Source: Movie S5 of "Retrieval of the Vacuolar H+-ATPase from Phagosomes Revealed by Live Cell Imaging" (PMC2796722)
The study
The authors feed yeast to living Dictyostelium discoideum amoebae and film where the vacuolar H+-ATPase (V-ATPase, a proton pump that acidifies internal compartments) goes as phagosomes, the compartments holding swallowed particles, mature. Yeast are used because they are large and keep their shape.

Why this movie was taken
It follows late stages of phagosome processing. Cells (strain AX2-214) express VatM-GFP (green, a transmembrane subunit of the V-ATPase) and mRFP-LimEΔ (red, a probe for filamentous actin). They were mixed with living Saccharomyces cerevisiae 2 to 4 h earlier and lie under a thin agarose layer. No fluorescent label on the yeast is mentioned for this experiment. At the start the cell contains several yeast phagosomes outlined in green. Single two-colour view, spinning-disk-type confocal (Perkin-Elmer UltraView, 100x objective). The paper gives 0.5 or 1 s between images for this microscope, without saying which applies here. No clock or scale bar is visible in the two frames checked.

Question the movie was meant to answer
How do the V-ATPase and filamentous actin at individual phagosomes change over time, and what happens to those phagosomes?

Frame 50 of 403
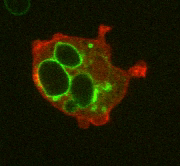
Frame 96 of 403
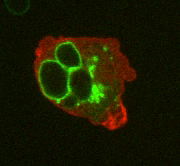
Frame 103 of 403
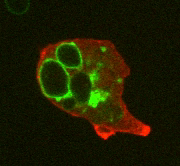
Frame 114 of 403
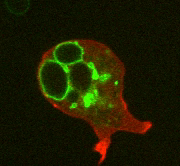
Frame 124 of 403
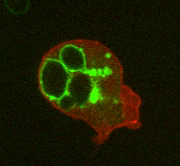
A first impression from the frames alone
Pump-rich membrane gathers at the depleting phagosome, then becomes attached to a pump-bearing neighbour. Seen: the VatM cluster grows beside the third phagosome as its rim fades (50-103), and then much of it follows the upper phagosome through its turns from about 152 onward. The bare membrane beside it does not regain VatM. Inference: pump may be recycled from an old phagosome to a neighbour through a shared endosomal pool, with redelivery to the old one blocked. Contractile vacuole or centrosomal endosomes that merely rest there are alternatives.

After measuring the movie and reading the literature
Phagosomes trade places beside a central pump pool
In one amoeba, as one yeast compartment lost its acid pump, a pump-rich membrane cluster came to lie beside a pump-bearing neighbour, mainly because the two compartments moved around a cluster that shifted little, and the neighbour showed no lasting gain of pump.

First, the limits. This is one cell and one depletion event. Where the cluster came from, whether pump passed to the neighbour, and whether the cluster sits at the centrosome cannot be tested here: that needs photoactivation and further markers.

A yeast phagosome about to be expelled loses its proton pump. The first reader saw pump-rich membrane gather beside it, then attach to and turn with a pump-bearing neighbour, and suggested recycling between them.

The gathering is real. The third phagosome's rim falls from 0.97 to 0.01 of the large one's, unevenly, without recovery. The cluster more than triples from frames 31-45 to 106-120 and stays large to 301. Its neighbour changes: bright membrane fills 0-5% of the upper phagosome's shell before 120 and about half after 261, while the third drops to zero.

Turning with the upper phagosome is not supported in frames 152-301: r is -0.16 and -0.06, whereas an attached spot with the same noise would give 0.71-0.87. Instead the phagosomes move. Between 91-150 and 276-301 the upper one travels 27.6 pixels, the third 18.7 and the cluster 9.0, with the same order relative to the cell or the large phagosome and at three thresholds.

Several results cut the other way. The cluster does shift. Its lower half partly follows the upper phagosome sideways (r 0.37-0.52). After the cut at 301/302 bearing and axis correlate at 0.40-0.64 (n = 18). Loose tethering is therefore possible, although the large pump-bearing phagosome collects almost none before 301.

No lasting transfer is seen: the upper rim is 1.10 of the large one at the start and 1.13 at the end. It rises to 1.25-1.48 while the cluster surrounds it, so transient gain is not excluded. The cluster exists at frame 1 and shrinks during the third's first loss.

The simplest account is a central VatM pool around which phagosomes rearrange. VatM vesicles lie beside the microtubule aster in 2 of 2 tubulin movies, by eye. Contractile vacuole membrane also forms bright patches and could contribute. The neighbour pattern appears in 1 of 2 other depletion movies, S6 and not S7.

The paper shows this cell in Fig. 3A, says the cloud dissipates, draws no destination, and speculates about reuse by new phagosomes. Related work covers recycling vesicles and docking on new phagosomes. What is left as new is a description of one cell.

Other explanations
(a) Pump handed from P3 to P2: about 10%. For: transient P2/P1 1.25-1.48. Against: returns to 1.13; the rise coincides with the cluster wrapping P2, few clean angles (11-13.5) and the cut. Transfer with later loss is not excluded.
(b) Selective, non-rigid tethering to pump-bearing phagosomes without net fusion: about 15%. For: S6 by eye, late co-rotation, known docking of VatM/Rab7 vesicles. Against: P1, also pump-bearing, collects almost none to 301 (1 of 2 pump-bearing phagosomes); S7 shows no such case.
(c) Contractile vacuole membrane in the pool: about 10% as main content. VatM does not separate it. In Fig. S4 dajumin-GFP itself forms bright compact patches, so shape cannot exclude it; that figure clears only the phagosome and vacuole in premature exocytosis.
(d) Splice or focus as the cause: unlikely, neighbour switch is complete by 261-280. (e) 'Blocked redelivery' to P3: untested; P3 touched the pool in 201-260 without regaining VatM.

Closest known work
Nearest: PMC2796722 (opened), same movie: pump removal by vesiculation, exocytosis, and speculated reuse by new phagosomes. Left as new: only a measured description, in one cell, that the pool persists and that P2 and P3 exchange places beside it. PMC5450189 (passages opened): V-ATPase leaves lysosomes on recycling vesicles after WASH arrives; no neighbour. PMC13143211 (passages opened): VatM/Rab7 endosomes cluster on and fuse with phagosomes; these are new ones. PMC6382210: search result only, not opened.

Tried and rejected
Mass balance: in-plane cluster gain (253 to ~890) exceeds in-plane P3 rim loss (151 to ~70, rough); one plane and saturation make it inconclusive. Trackers: first P3 watershed leaked; optimiser run left no output; fixed-ellipse fit used, checked by eye. Ring-vacuole tracker failed once, then partly worked; its correlations (P2 -0.1 to -0.5) are weak evidence. First movement test included leaky P2 masks and crashed; rerun area-filtered. First P2/P1 series was cluster-contaminated, replaced. Added on review: positive control for co-rotation, three thresholds, three reference frames, split halves. 'Hardly moves' in the earlier draft was too strong and is withdrawn.

